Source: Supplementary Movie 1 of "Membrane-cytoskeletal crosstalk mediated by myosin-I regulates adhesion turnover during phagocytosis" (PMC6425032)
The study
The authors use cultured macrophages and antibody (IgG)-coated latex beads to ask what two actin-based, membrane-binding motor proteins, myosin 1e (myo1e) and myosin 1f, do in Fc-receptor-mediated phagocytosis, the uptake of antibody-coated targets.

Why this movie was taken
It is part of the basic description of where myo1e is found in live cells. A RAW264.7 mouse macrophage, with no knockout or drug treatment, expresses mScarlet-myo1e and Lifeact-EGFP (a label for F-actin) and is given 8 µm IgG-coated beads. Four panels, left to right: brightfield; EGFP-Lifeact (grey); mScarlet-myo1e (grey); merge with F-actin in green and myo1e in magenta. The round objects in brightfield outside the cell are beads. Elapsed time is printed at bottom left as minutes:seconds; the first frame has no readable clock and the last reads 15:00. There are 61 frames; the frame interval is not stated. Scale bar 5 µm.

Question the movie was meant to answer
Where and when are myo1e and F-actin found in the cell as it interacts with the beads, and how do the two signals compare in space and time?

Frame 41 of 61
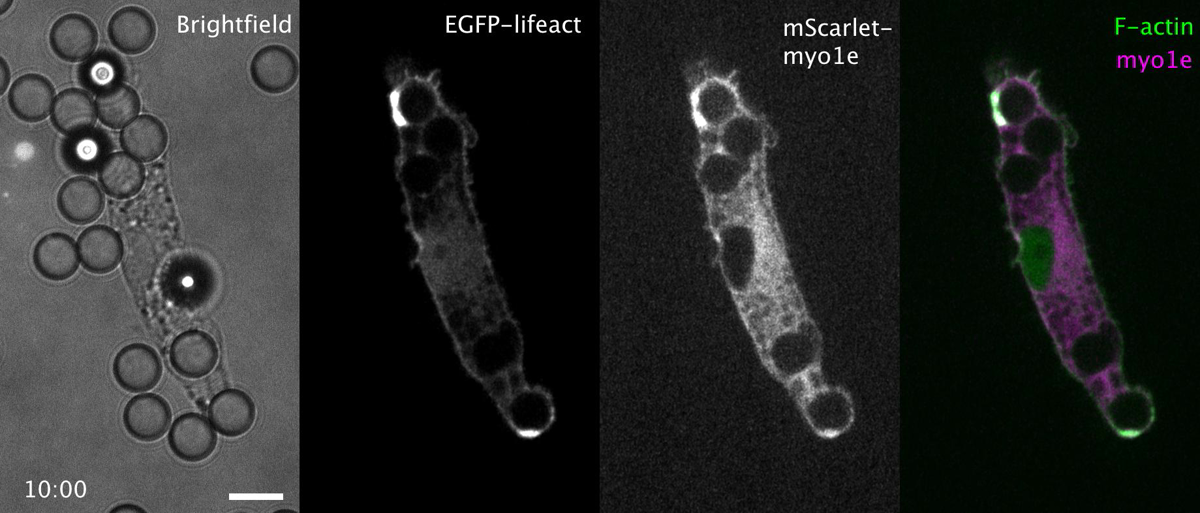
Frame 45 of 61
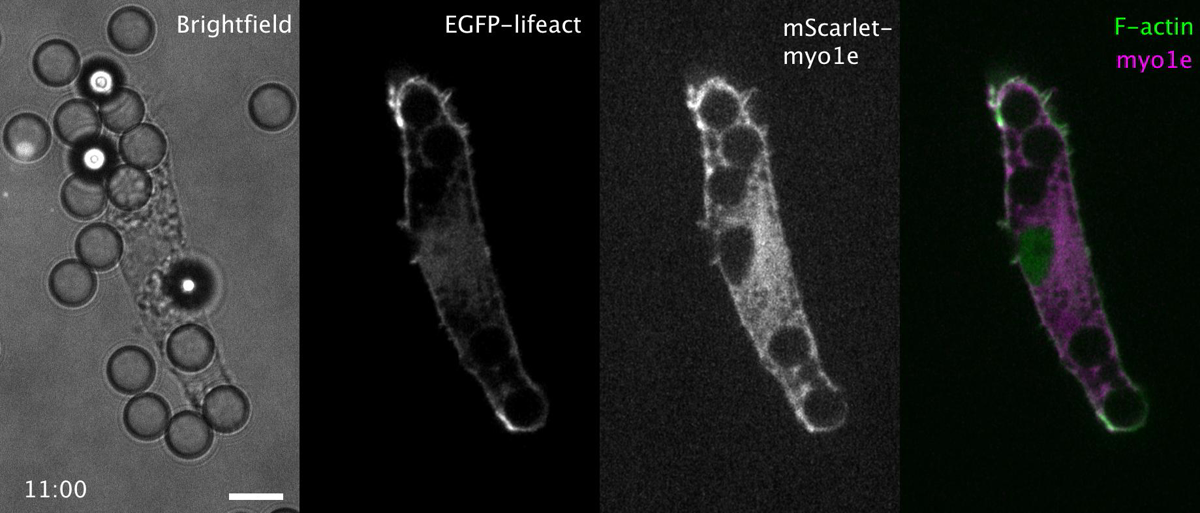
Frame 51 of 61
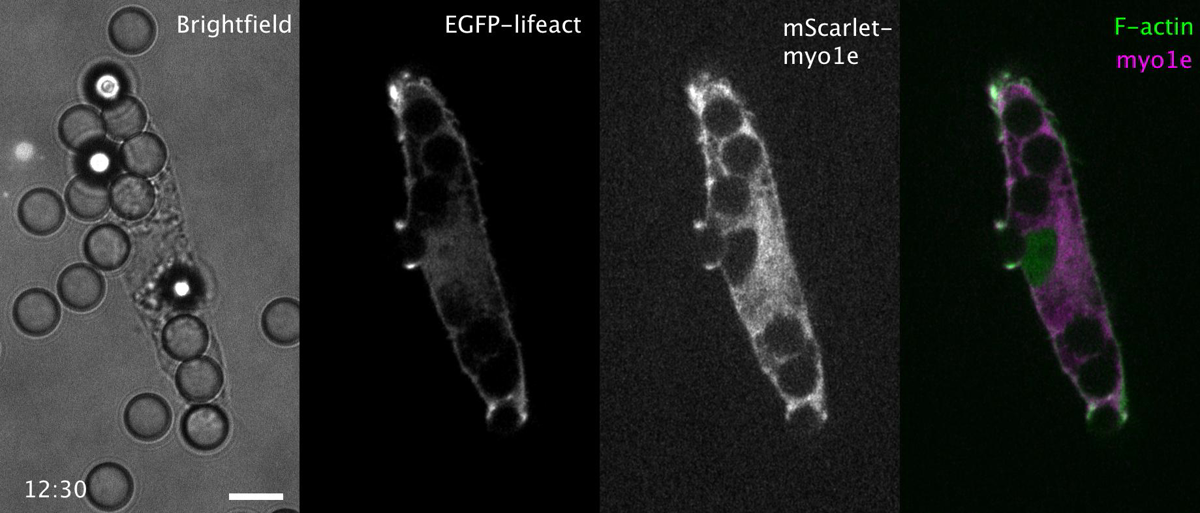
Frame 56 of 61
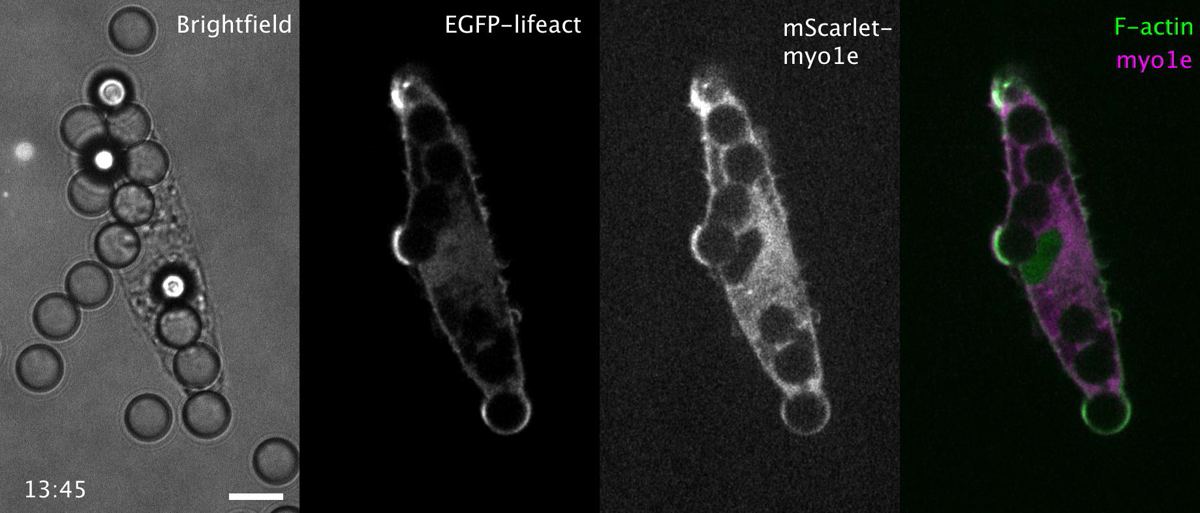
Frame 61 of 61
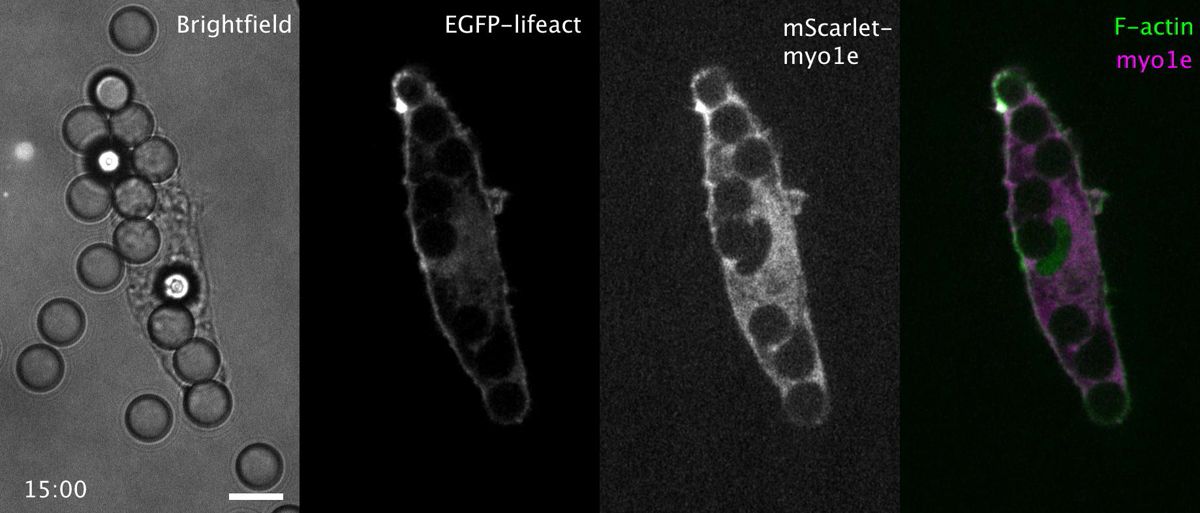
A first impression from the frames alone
Myo1e spans the closing gap of the flank cup one frame before dense F-actin. Seen: at 13:30 a thin continuous myo1e line joins the two bright arms across the outer face, while Lifeact still leaves the gap almost empty; at 13:45 both fill it. Known: myo1e binds acidic phospholipids as well as F-actin. Inference: myo1e may enter the last-closing membrane before dense actin assembles, perhaps to tether or help close it. A later myo1e exposure during fast closure, or higher contrast from a different probe background, could give the same picture. Other beads show no lead, so the order is not general.

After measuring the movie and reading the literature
Myosin-first cup closure is mostly camera delay
Myosin 1e is seen across the last gap of one closing cup before dense actin, as the paper itself reports, but motion in the same movie suggests that the myosin picture was taken about 2 to 3 seconds after the actin picture, which would account for more than half of the apparent lead.

A macrophage swallows a bead by sending two arms of membrane over it until they meet. The first reader saw that, on the bead beside the nucleus, the motor myosin 1e crossed the last gap before dense actin did.

The picture is real, but it is clear in only 1 of 4 closures measured in this cell, in one frame; with the myosin 1f movie it is 2 of 5. At 13:15 the gap is equally wide in both labels. At 13:30 myosin 1e is unbroken, about 20 times the background spread at its weakest, while Lifeact is below a quarter of its peak over 42 degrees, faint but not absent. At 13:45 both fill it.

The claim needs the two images to be taken at the same time, so I tested that from motion. Across the movie, myosin 1e is displaced from Lifeact in proportion to how fast structures move, corresponding to about 2 to 3 seconds. The displacement is outward where structures advance and inward where they retract, and there is no outward displacement where they are still. A motor that merely sits at the front would not reverse; a later exposure does. Moving Lifeact forward by 2.5 to 3.2 seconds raises its gap level from 0.15 to 0.29-0.33 of peak, against 0.40 for myosin 1e. Full agreement needs about 4.5 seconds, so a remainder is possible, but it depends on assuming that actin fills the gap linearly. Movie 2 shows a delay of the same sign, so it does not settle the matter. The paper lists one camera for this confocal and gives no channel order.

I therefore think a later myosin exposure is the main cause in this frame (about 65%), with a true lead as the main cause at about 20%. Fixed-cell images in the paper, with colours swapped and no timing difference, do place these myosins ahead of actin, so a small spatial lead may well exist without being shown by this frame. Whether myosin 1e enters by binding lipid, tethers membrane or helps closure is untested here; the text reports that localisation needs the TH2 domain and a working motor.

The finding is not new. Figure 1d is this bead and this frame, with arrowheads and the legend 'myo1e preceding F-actin, particularly at cup closure'. Dictyostelium myosin-IB was earlier placed at the border of phagocytic cups. What is left over is a caution: the live lead should be corrected for the channel delay or repeated with simultaneous cameras.

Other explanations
(1) True lead of myo1e at the closing edge, over and above the delay, as main cause: about 0.20. For: residual of about 0.07-0.11 in gap/peak; fixed-cell EGFP-myo1e/f with phalloidin, free of exposure delay and with colours swapped, show the myosins ahead of actin (Fig. 1c, Supp. Fig. 1c; Fig. 3f-h shows a myosin rim). Against: 1 of 4 closures; no lead in frame 54; no static outward offset. A small spatial lead and the delay can both be true.
(2) Display and probe contrast (clipped Lifeact background, near-saturated arms): about 0.10. For: Lifeact is weak but present in the gap. Against: frame 54 gaps equal and frame 56 ratio reversed, so one fixed linear scaling fails.
(3) Grazing focal geometry at the cup lip: about 0.05. Untested; a single plane.
(4) Static misregistration: rejected, under 1 px.

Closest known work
Nearest: PMC6425032 (source, opened): same bead, frame and conclusion. Left over here: only the gap measurement and the evidence of a channel delay, which is a caution, not biology. PMC2851664 (opened, passages): in Dictyostelium, myosin-IB is at the front of actin waves and at the border of the phagocytic cup near the membrane; same order, other organism, no closing gap in the passages read. PMC8585483 (opened, passages): myo1e/f at tips of actin 'teeth' in RAW cells; no closing-gap time course read. PMC13142426 (2026 preprint, opened, passages): myo1e/f loss gives premature actin rings and stalled closure; actin cap after enclosure. PMC3863413 (not opened, abstract): myosin 1E at lamellipodium tips.

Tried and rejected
Static misregistration rejected. One fixed scaling rejected. My earlier view that a true lead was most likely (0.65) is withdrawn after the motion test. Other closures: automatic circle fits mix in cytosol on the cell side, and bottom bead 2 was sampled every second frame, so they are weak tests. Fraction of rim below 25%: top bead frame 7, Lifeact 0.12 and myo1e 0.03, and bottom bead 2 frame 38, 0.07 and 0.01, lean to myo1e; bottom bead 3 frames 56-57, 0.11/0.07 and 0.18/0.17, lean to actin. No clear lead by eye on the outer face. The cortex reference in a check sampled the wrong place and is not used. Not possible here: simultaneous imaging, swapped probes live, membrane marker, truncations.

